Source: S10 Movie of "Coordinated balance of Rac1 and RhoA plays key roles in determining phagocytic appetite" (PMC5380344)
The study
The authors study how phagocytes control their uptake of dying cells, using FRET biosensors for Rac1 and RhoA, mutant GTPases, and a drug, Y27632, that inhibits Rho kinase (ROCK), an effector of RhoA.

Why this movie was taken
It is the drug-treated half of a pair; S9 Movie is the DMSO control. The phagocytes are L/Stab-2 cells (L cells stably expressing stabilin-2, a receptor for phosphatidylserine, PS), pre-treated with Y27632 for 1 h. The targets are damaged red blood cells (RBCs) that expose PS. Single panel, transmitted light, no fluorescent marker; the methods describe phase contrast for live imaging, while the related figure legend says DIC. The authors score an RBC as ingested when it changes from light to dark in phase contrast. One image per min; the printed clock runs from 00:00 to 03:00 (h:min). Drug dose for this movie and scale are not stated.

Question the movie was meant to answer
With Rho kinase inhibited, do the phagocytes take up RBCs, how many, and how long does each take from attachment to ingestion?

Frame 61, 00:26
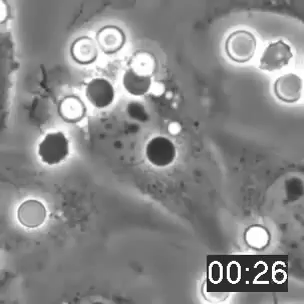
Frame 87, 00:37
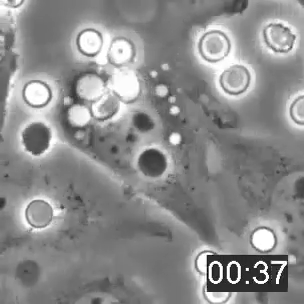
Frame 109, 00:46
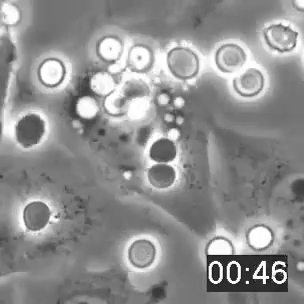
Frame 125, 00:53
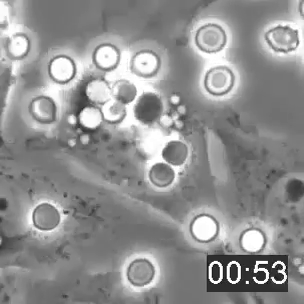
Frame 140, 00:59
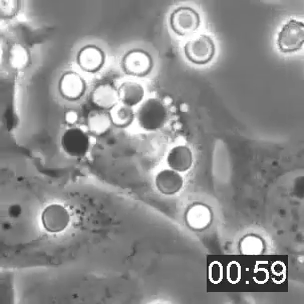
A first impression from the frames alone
The nucleus turns by roughly half a revolution while phagosomes accumulate, then stops. Seen: at 00:00-00:21 the large elongated nucleolus lies on the far side of the nucleus from the tail, with the next largest nucleolus tailward of it. Their axis swings steadily through 00:31, 00:37, 00:41 and 00:46. By 01:12-01:18 the order is reversed, with the large nucleolus tailward, and it stays so to 03:00. The notes treat the nucleus as static. Known: fibroblast nuclei can rotate, driven by microtubule motors and restrained by actomyosin coupling. Inference: with ROCK inhibited the nucleus may be loosely anchored, and motors carrying phagosomes or pushing by incoming cargo may turn it. Its stop as the phagosomes pack beside it suggests they act as a brake. During the same period the seventh RBC moves around the nucleus in the same direction, so nucleus and cargo may share a drive. The largest nucleolus is partly hidden at about 00:50-00:59, so that stretch is interpolated.

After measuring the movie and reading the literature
Nucleus turns half a revolution while cell overeats
In one drug-treated cell that swallowed many red blood cells, the nucleus turned through about half a revolution over 90 minutes and then held its heading; what turned it is not known, and uptake events did not time the turning better than chance.

The cause is not established. The test it most needs, whether turning follows uptake, was run and came out against a simple link: at 13 ingestion times from Fig 4A the nucleus turned no more than under shifted times (p 0.07-0.51 in four windows). Motor inhibition, drug without targets and replicate cells cannot be tested here.

The motion itself is real, in one nucleus. Three nucleoli can be followed. The largest begins on the upper side with the second below it; by 90 min the order is reversed. A smaller pair stays visible while the largest is hidden, so the reversal does not rest on interpolation. The main axis goes from 69 to 264 degrees, about 195 degrees clockwise, and landmark-free registration gives 202 degrees by 90 min. Later it swings by 20-30 degrees without net turn. Some deformation or tilt is mixed in, since the nucleolar triangle flattens.

The course is uneven: almost still for 10 min, slow to 38 min, then 6 degrees per min until 48 min in all three pairs. In that burst a bright mass of red cells presses on the upper right of the nucleus. One direct registration across the burst was ambiguous.

Half a turn was seen in 1 of 2 nuclei in the drug movie and 0 of 3 in DMSO. The other drug-treated nucleus turned 18 degrees or less. The DMSO nuclei turned about 25-65 degrees, depending on nucleus and method, two one way and one the other. In one of them a phagosome arrived, dented the nucleus, and the nucleus turned about 30 degrees in 5 min and stayed; direct registration agrees (30-40 degrees), although a coarse stepwise one failed. This is one event, picked by eye.

The best reading is ordinary nuclear rotation of the fibroblast kind, perhaps with steps added by cargo contact. Whether the ROCK inhibitor frees the nucleus cannot be told, because drug and load go together in one cell. A shared drive is weakly supported, as phagosomes moved both ways. A brake is untested.

The paper does not report it, though Fig 4A shows stills (also Fig 3, S2, S3). The nearest paper opened, PMC3972233, treats nuclear motility and cites dynein-driven rotation; the key rotation paper could not be opened. What is left as new is the setting, an overfed phagocyte. A useful next step is to score contacts with the nucleus, blind to turning, in many cells with and without drug.

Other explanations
1. Cargo driven against the nucleus off-centre turns it, about 25%. For: two events picked by eye. (a) S10 burst. (b) S9 left nucleus, DMSO: within +/-9 deg at 144-158 min, then about 30 deg at 158-163 min as one phagosome arrives and dents it, then stable; direct registration over 152 to 167 min peaks at 40 deg, NCC 0.82. Against: the event test is negative; a coarse 4-min registration of (b) failed with the opposite sign at the search limit (-32 deg, NCC 0.71); the slow phase has no scored ingestion.
2. ROCK inhibition loosens anchorage, cannot tell; compatible with either. For: largest turn is in a drug cell. Against: 1 of 2 drug nuclei turned 18 deg or less over 100 min; drug and cargo load are confounded.
3. Nucleus and phagosomes share one drive, about 10%. Against: first dark phagosome moved 38 deg the other way at 6-49 min; one RBC body moved +61 deg at 75-128 min, mostly after the nucleus settled; many moved under 15 deg. For: one dark body moved +63 deg at 0-52 min and another +30 at 11-32 min, and a bright vesicle about 30 deg at 21-30 min.
4. Phagosome brake: cannot tell, one stop in one cell.
5. Nucleoli swapping or moving alone, below 5%: M and S remain visible, three pairs agree.
6. Drift or splicing, below 2%.

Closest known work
Nearest opened: PMC3972233 (passages): glioma nuclear motility; notes a nucleus that does not rotate while oscillating and cites work on dynein-driven nuclear rotation. Same: nuclear motion by cytoskeleton. Differs: no phagocytosis and no half turn in the passages read. PMC5719076 (opened at passages): dynein carries large phagosomes to the nucleus; no rotation of the nucleus in the passages returned.
Closer but not opened: PMC2819424, Levy and Holzbaur 2008, dynein-driven nuclear rotation in motile fibroblasts (not in the open collection); Gerashchenko et al 2009, dynein motor and vimentin brake (title).
Left as new: only the setting, a phagocyte filling with cargo under a ROCK inhibitor. Ten searches of open titles and abstracts found no such case.

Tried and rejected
Drift, repeats, splicing. Swapped nucleoli. Common swirl (mixed, some bodies do move clockwise). Drug alone as sufficient (n = 1). Ingestion as pacemaker (not significant). The disc tracker had identity errors: the tracks at distance 9-11 px are the large nucleolus itself. S9 lower landmark fit at 38 min is a misassignment (residual 7.5 px, scale 1.4), and its registration jumps at 60-91 min have low NCC (0.49-0.74), so its turn is uncertain between 41 and 64 deg.

